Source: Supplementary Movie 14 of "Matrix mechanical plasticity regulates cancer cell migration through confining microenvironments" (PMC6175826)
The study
The authors encapsulate human breast adenocarcinoma cells (MDA-MB-231) in 3D hydrogels made of interpenetrating networks (IPNs) of alginate and reconstituted basement membrane matrix. The gels have nanometre-scale pores and similar stiffness but differ in mechanical plasticity, i.e. how permanently they deform under force. The authors film the cells in them.

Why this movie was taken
It is one of a set in which force-generating pathways are inhibited in high plasticity (HP) gels. Here the medium contains the ROCK inhibitor Y-27632 (10 µM in the methods), with serum and EGF as stimulus. Red is RFP-LifeAct, which labels actin. White squares and lines are the cell centroid tracking overlay; the lines are already drawn in the first frame. The thin grey lines are a display grid. Single panel, close-up view of a confocal stack spanning 40 µm, shown as a 3D rendering. One frame every 20 min for 11 h; clock at lower right. Scale bar 30 µm. No untreated control is in this file.

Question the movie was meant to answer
How do cells in an HP gel behave over time, in shape and position, when ROCK is inhibited?

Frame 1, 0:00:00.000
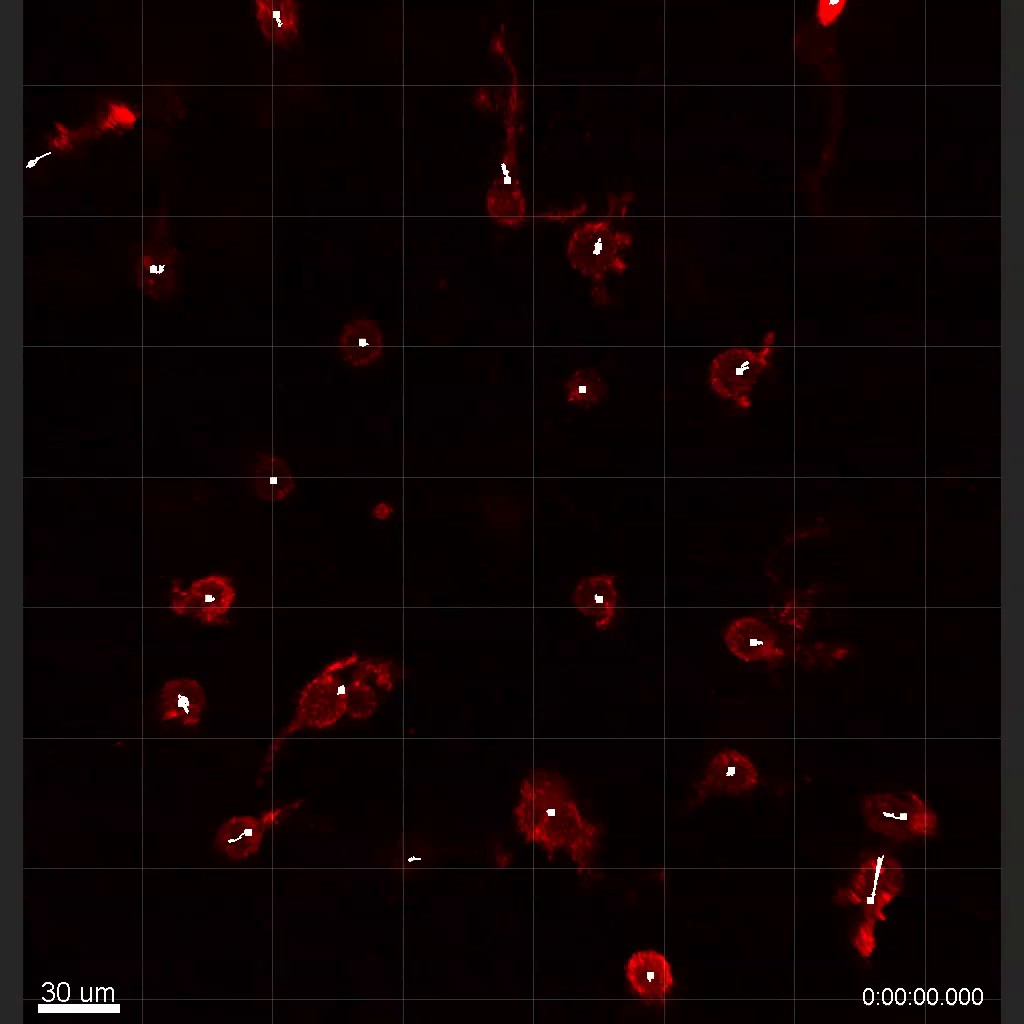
MDA-MB-231 cells are embedded singly or in small groups in an alginate–basement membrane network whose nanometre-scale pores are far smaller than a cell body. Mammalian proteases do not cleave alginate, so a cell probably has to open a path mechanically. Actin polymerisation pushes protrusions outward, integrins can grip the basement membrane ligands, and actomyosin contraction pulls on the matrix and draws the body and nucleus forward. In a high plasticity gel, such deformations should partly persist, leaving room to advance. ROCK normally sustains contraction by promoting myosin light chain phosphorylation, directly and through myosin phosphatase inhibition, and stabilises actin through LIMK–cofilin. Y-27632 therefore tests whether protrusion can still lead to movement when contractility is weakened.

At the start, many cells are round, about 15 µm across, with LifeAct marking a cortical actin rim, so actin is still assembled at the cortex. Others already carry actin-rich extensions: short irregular ones around the body, or thin processes. One round body holds a process nearly 60 µm long with a small actin-rich side branch partway along it, plus a second process about 20 µm long. Protrusion is thus possible here, although how long the drug had acted is not stated. This frame cannot show migration; the pre-drawn tracks, mostly short with a few longer, suggest limited, uneven displacement to be checked against later frames.

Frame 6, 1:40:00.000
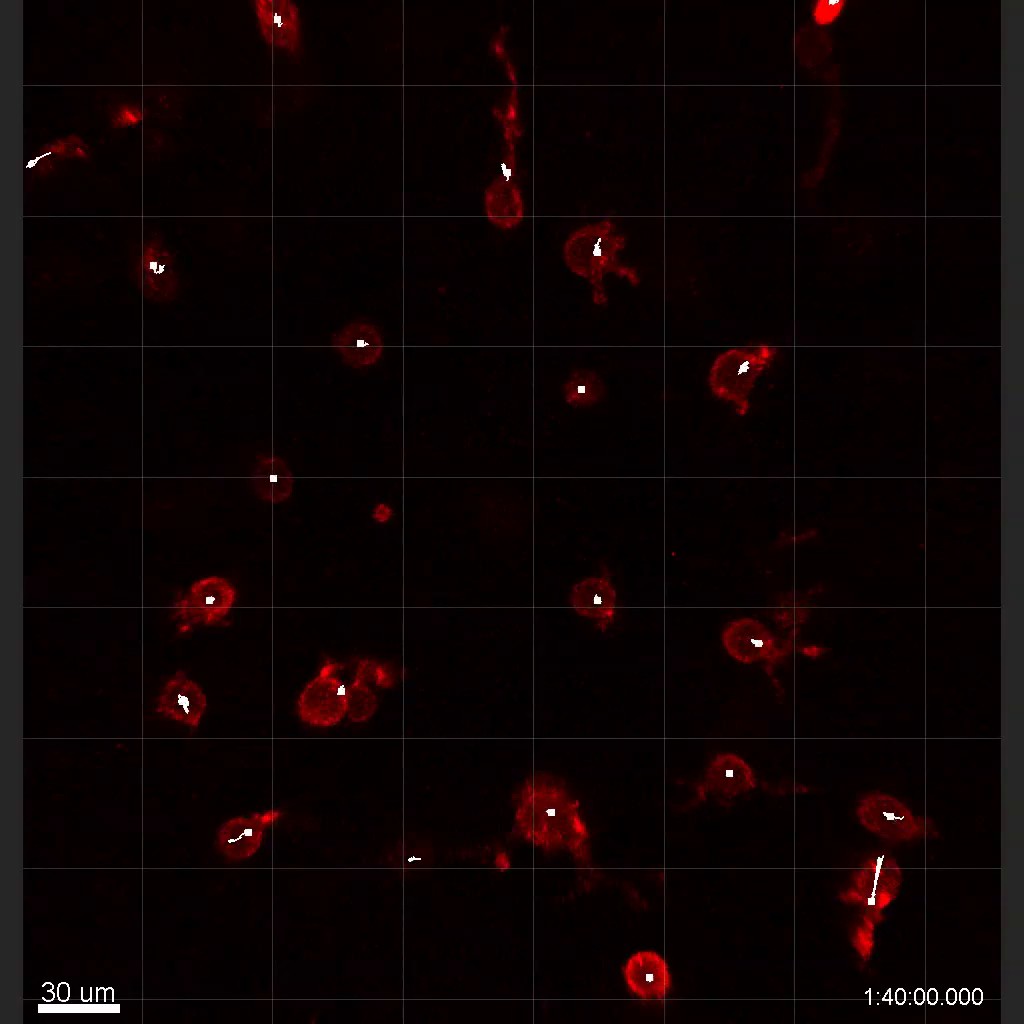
Protrusion and retraction continue under Y-27632, but they are largely uncoupled from movement of the cell body. The larger cell of the touching pair withdraws a process of nearly 30 µm within roughly an hour. Its LifeAct signal gathers at the shortening tip, and the body rounds up almost in place. A nearby cell pulls its thin process back to a short actin-rich stub, while another extends an actin-rich protrusion and loses it by 1:40. The cell with the longest process withdraws its second, 20 µm process by 1:00 and its side branch by 1:40. The left-edge cell loses actin from the middle of its process first, leaving an isolated actin mass about 40 µm out. Elsewhere, one cell reshapes its short protrusions into longer fingers and another sends out fine lateral processes, yet most bodies and centroids shift by only a few micrometres.

Actin assembly and turnover therefore persist. Retraction probably reflects detachment from the matrix plus actin disassembly, membrane tension or residual myosin activity, since myosin can be activated without ROCK. The protrusions may be too short-lived, or their pulling too weak, to widen a path for the nucleus. However, the process of nearly 60 µm also persists without its body advancing, so short lifetime cannot be the only limit.

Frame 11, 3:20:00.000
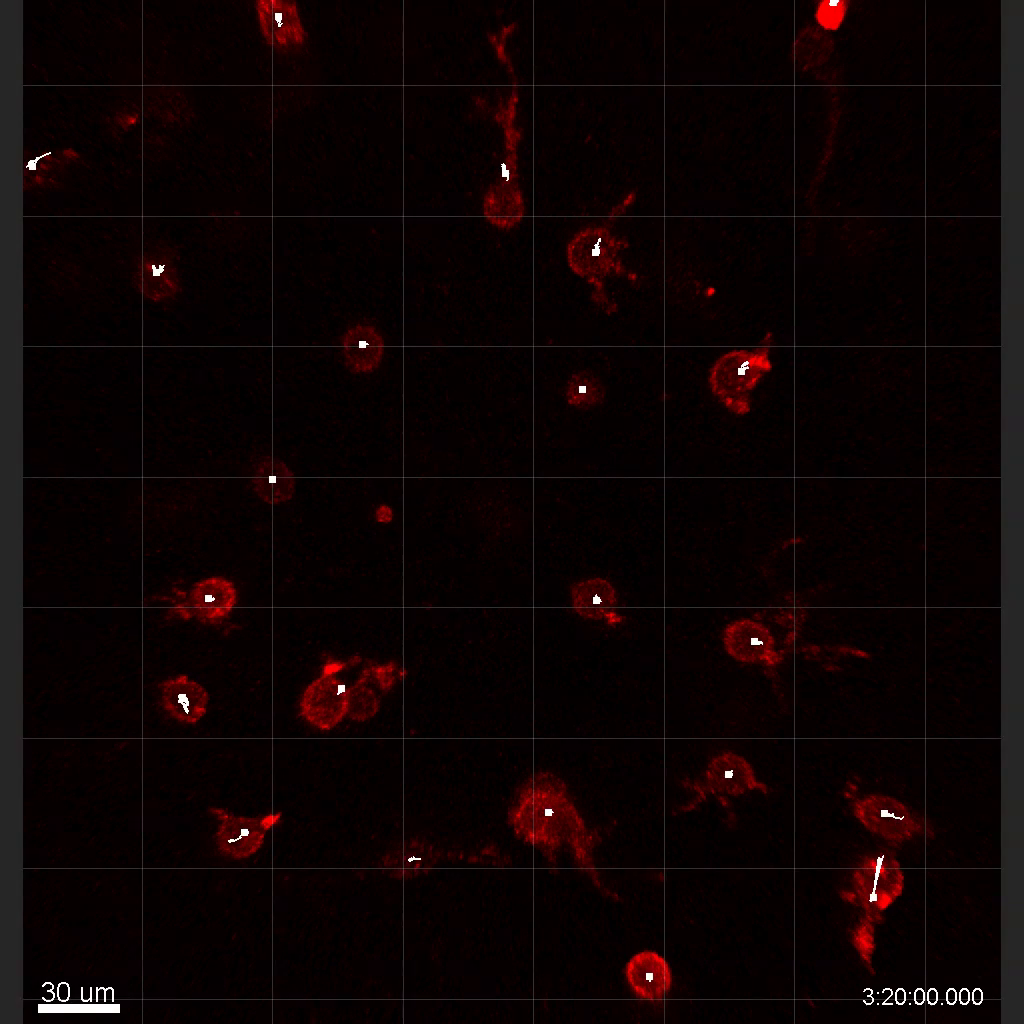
Under Y-27632 the cells keep extending protrusions, still without moving their bodies, and some extension is regrowth rather than new growth. The round many-fingered cell had shortened its thin process to about 20 µm at 1:40; it pushes actin out again along the same line to about 40 µm by 2:20–2:40 and holds 35–40 µm through 3:20. Its neighbour shortens a similar process and keeps several short, branching fingers. Another cell grows a finger about 25 µm long from around 2:40, and a smaller cell raises a spike beside its existing stub. The left-edge cell clears actin from its distal process by 2:40, then shows it again near the former tip at 3:20. Cell bodies shift by no more than a few micrometres.

A process held for about an hour further weakens short lifetime as the main limit. Actin polymerisation, probably driven by Arp2/3 and formins that do not need ROCK, seems able to push slender extensions into the gel. What is probably missing is enough pull on the matrix, or enough force to widen a passage for the nucleus. Protrusions pointing in different directions on one cell could also make any traction cancel out. Without an untreated control, this movie alone cannot assign the immobility to ROCK loss.

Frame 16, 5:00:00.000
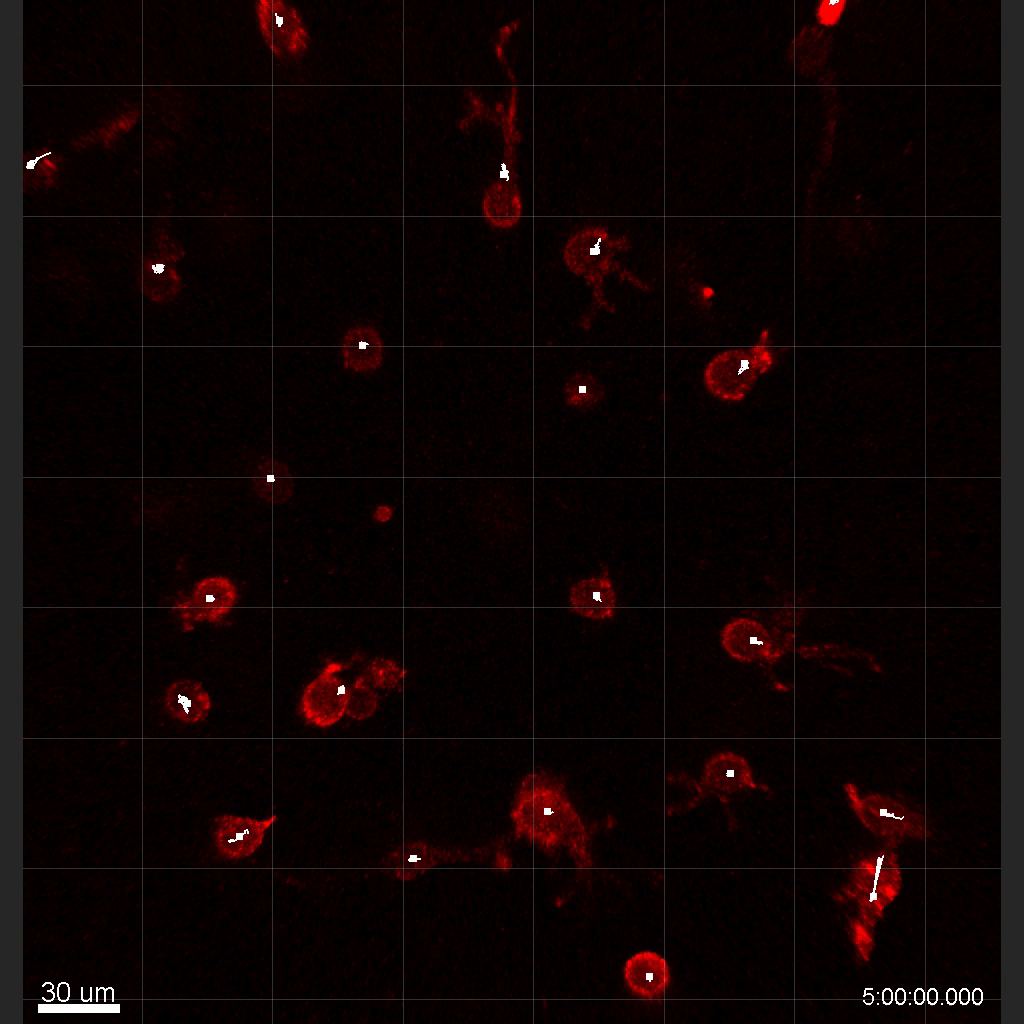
Under Y-27632 the cells rebuild actin at sites they used before, and their bodies still gain no ground. The cell with the longest process re-forms its side branch about 30 µm out from the body, roughly where the one at 0:00 had been: a faint web thickens into a forked arm of 15–20 µm while the main process persists. Actin assembly can therefore be sustained far from a stationary body. In the left-edge cell, actin spreads from the former tip, about 40 µm out, back toward the body, with a gap near the body still open at 5:00. This inward filling suggests that the distal part of the process survived the earlier loss of LifeAct signal.

Other sites lose actin over the same period: one multi-fingered cell drops its upper spike by 4:00 but branches below, and the large cell shortens its trailing process. This fits local competition for actin regulators, probably involving Rac and Arp2/3. In fibrosarcoma cells in collagen tracks, Y-27632 also leaves long protrusions (PMC9110550).

Neither branching nor persistence moves a body more than a few micrometres, consistent with weak pulling or with a passage too narrow for the nucleus. The 14 µm centroid jump in the right-hand pair at 4:20–4:40 is not movement: the two touching cells are briefly counted as one, and their bodies stay put.

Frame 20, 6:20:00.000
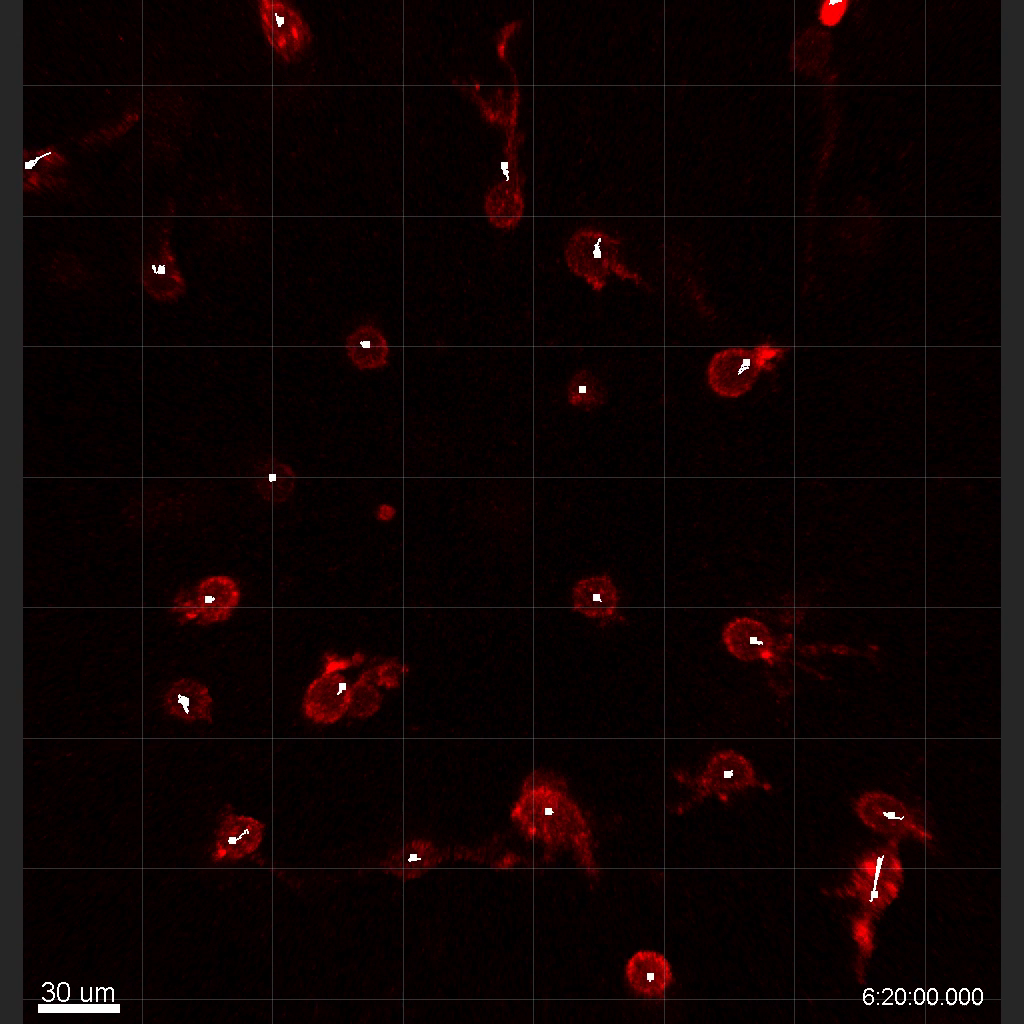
Under Y-27632 the cells can move their protrusive activity to a different side, yet this change of polarity still does not become migration. The cell at lower left loses its spike by about 5:40, raises a small one on another side by 6:00, and has LifeAct concentrated roughly opposite the original spike by 6:20. The upper cell of the right-hand pair similarly loses one spike and shows a process on its opposite side. Both bodies shift only about 2–3 µm.

Actin nucleation is therefore not locked to one site. Local Rac or Cdc42 activity may fade as a protrusion fails and rise elsewhere, although these signals are not imaged. Such switching would keep a cell from pulling steadily in one direction. It cannot be the whole explanation, because the long forked process keeps its orientation and its side branch persists while its body stays put. That again points to weak pulling or an insufficiently widened path, which this movie cannot separate.

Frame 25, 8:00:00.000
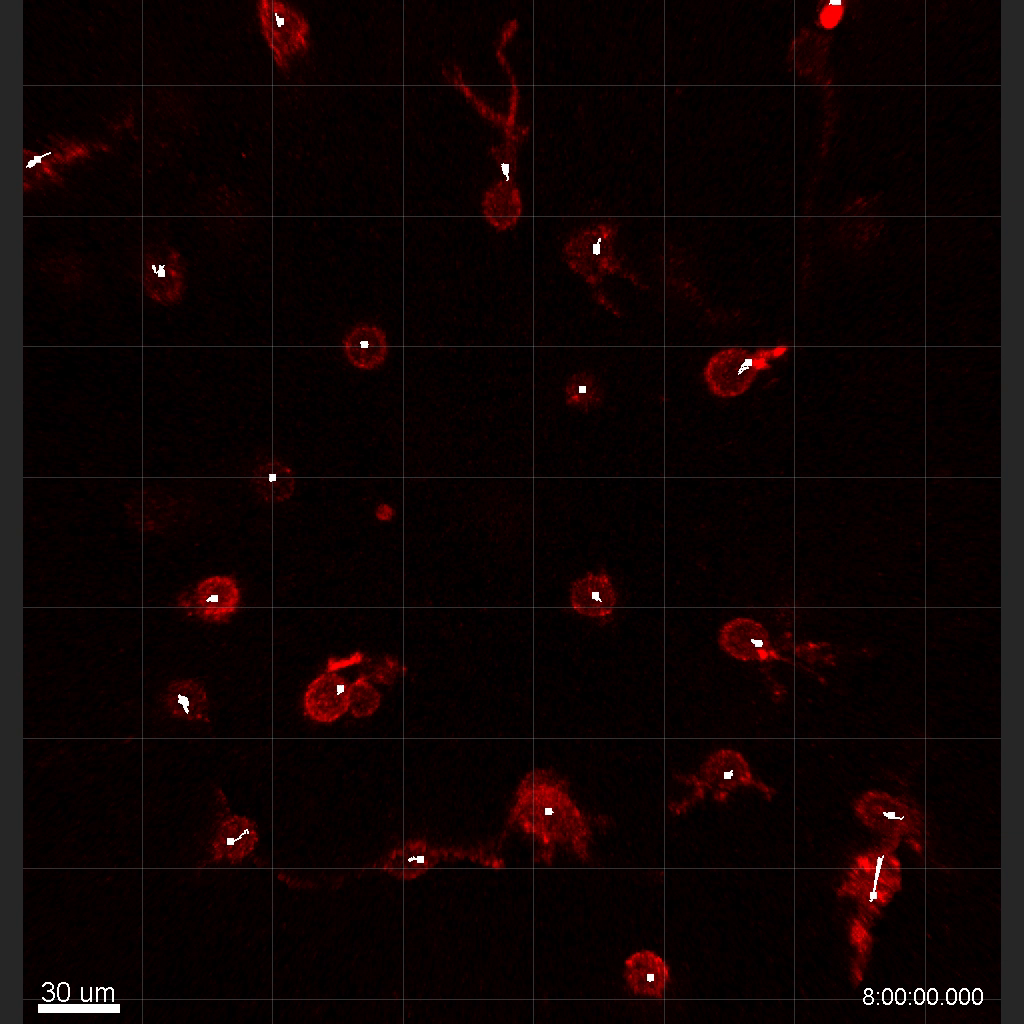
Under Y-27632 the cells keep withdrawing and rebuilding processes, and some reuse the same route. The cell at the left edge loses most of its long process by 6:40–7:00, then rebuilds it in nearly the same direction from 7:20 onward. The lower-left cell also loses a spike and regrows one on the same side. The regrowing actin may be entering a channel that the earlier process left in the plastic gel, although surviving adhesions or a dim membrane thread could guide it too, and the matrix is not imaged.

The forked cell's side branch narrows from a broad, web-like base into a slender arm nearly 30 µm long, perhaps as branched actin is replaced by bundles. Elsewhere, the many-fingered cell's process has about 40 µm of actin at 6:40 but only about 30 µm by 7:40, with a dim distal trace at 8:00.

A small lower cell holds processes of about 45 and 30 µm on opposite sides, which could balance its traction. This cell has brightened steadily since the start, as have other dim cells while some bright ones fade, so a slow shift in depth probably accounts for part of its emergence. Most centroids move no more than about 3 µm, and the left-edge cell's 4 µm follows actin returning to its process, so reusable routes for protrusion still do not carry the bodies forward.

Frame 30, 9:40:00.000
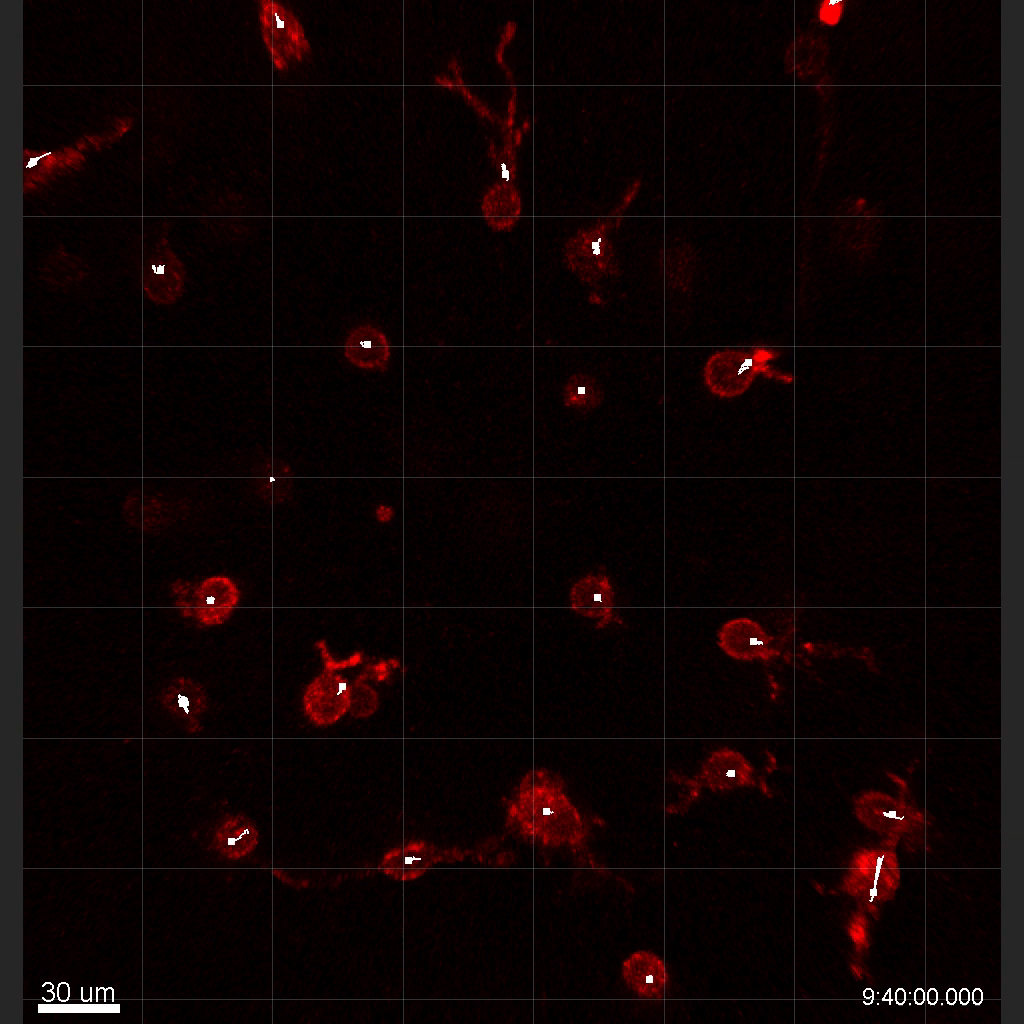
Under Y-27632 the cells still assemble protrusions quickly and redirect them, so even late in the recording the immobile bodies do not reflect a general failure of actin assembly. The many-fingered cell's LifeAct draws back to about 20 µm by 8:40, returns to nearly 40 µm by 9:00 on nearly the same line, and stays near 40 µm through 9:40. The same process shortened around 1:40, 3:40 and 6:00 and each time returned to 38–40 µm, so it cycles every two to three hours toward a similar limit. Such fast returns probably mean actin refilling a surviving membrane thread or a channel left in the gel, rather than a new path, which strengthens the reuse idea.

Another cell redirects: its lower processes shorten and, from about 8:40, it holds a roughly 20 µm process on the opposite side, along the line of the finger it raised at about 2:40. The large cell's broad actin skirt gives way to a thin extension, perhaps as branched actin is bundled. The forked process persists.

Most centroids move only about 2 µm, the largest shift being about 4 µm, so neither reuse nor redirection brings the bodies forward. Weak pulling and a too-narrow passage both remain possible.

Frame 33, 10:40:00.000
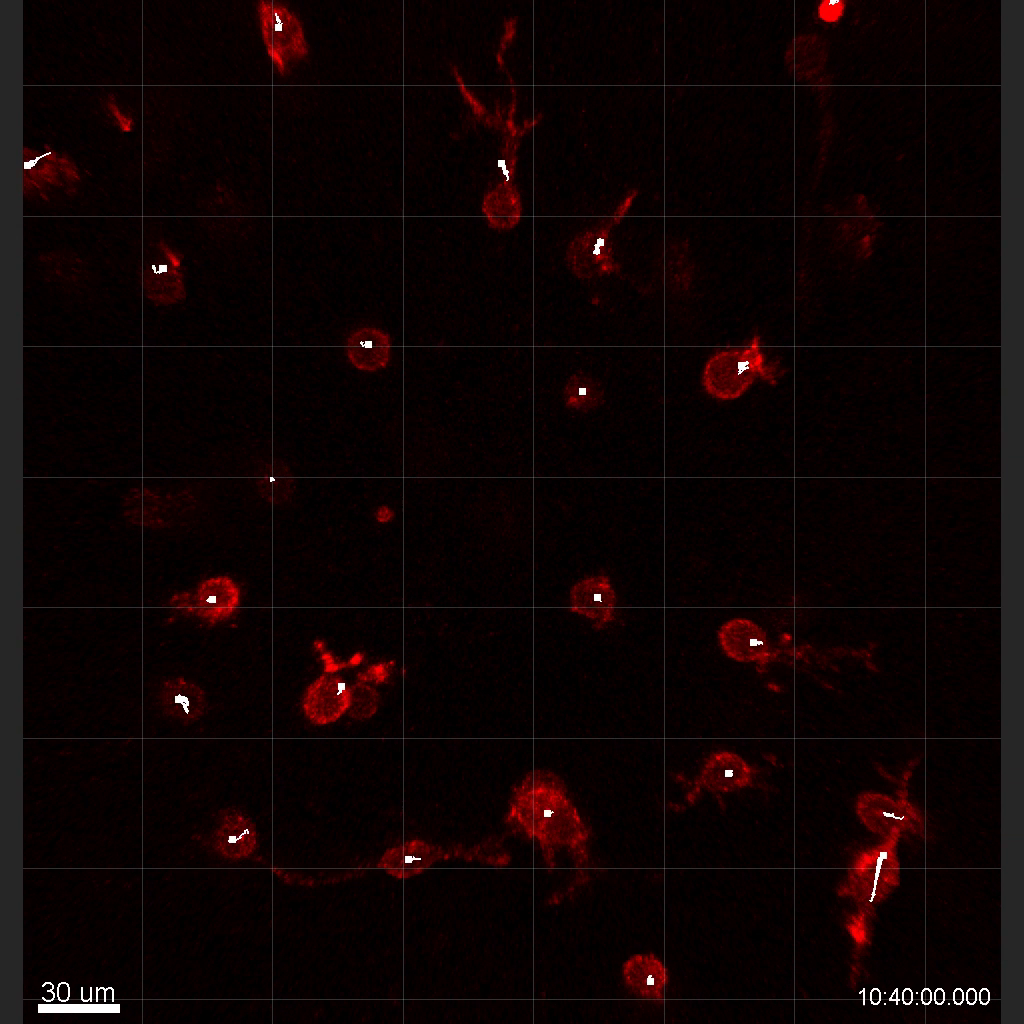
Under Y-27632 the cells are still exploring the gel without travelling through it near the end of the recording. The left-edge cell loses actin from the middle of its process by 10:00 but keeps an isolated LifeAct spot near the former tip, which becomes a short streak by 10:40. Similar isolated tip spots at 0:40 and 3:20 preceded this, and after 3:20 the gap refilled, so a membrane thread too thin or dim to see probably still connects it, although a shed fragment is possible. The large cell replaces its thin extension with a curved process in a different direction, close to routes it used at about 2:40 and 5:00, and the forked cell keeps its main process while growing a short new side branch.

In the right-hand pair, an actin-rich bridge between the two cells strengthens by 10:40. The lower cell's centroid jumps about 14 µm between 10:00 and 10:20 as the upper cell's centroid disappears, and the remaining mark lies midway between them. The tracking has merged two touching cells, as at 4:20–4:40, so this long track is not evidence of migration. Protrusion thus remains uncoupled from body translocation; the role of ROCK still needs the untreated control.

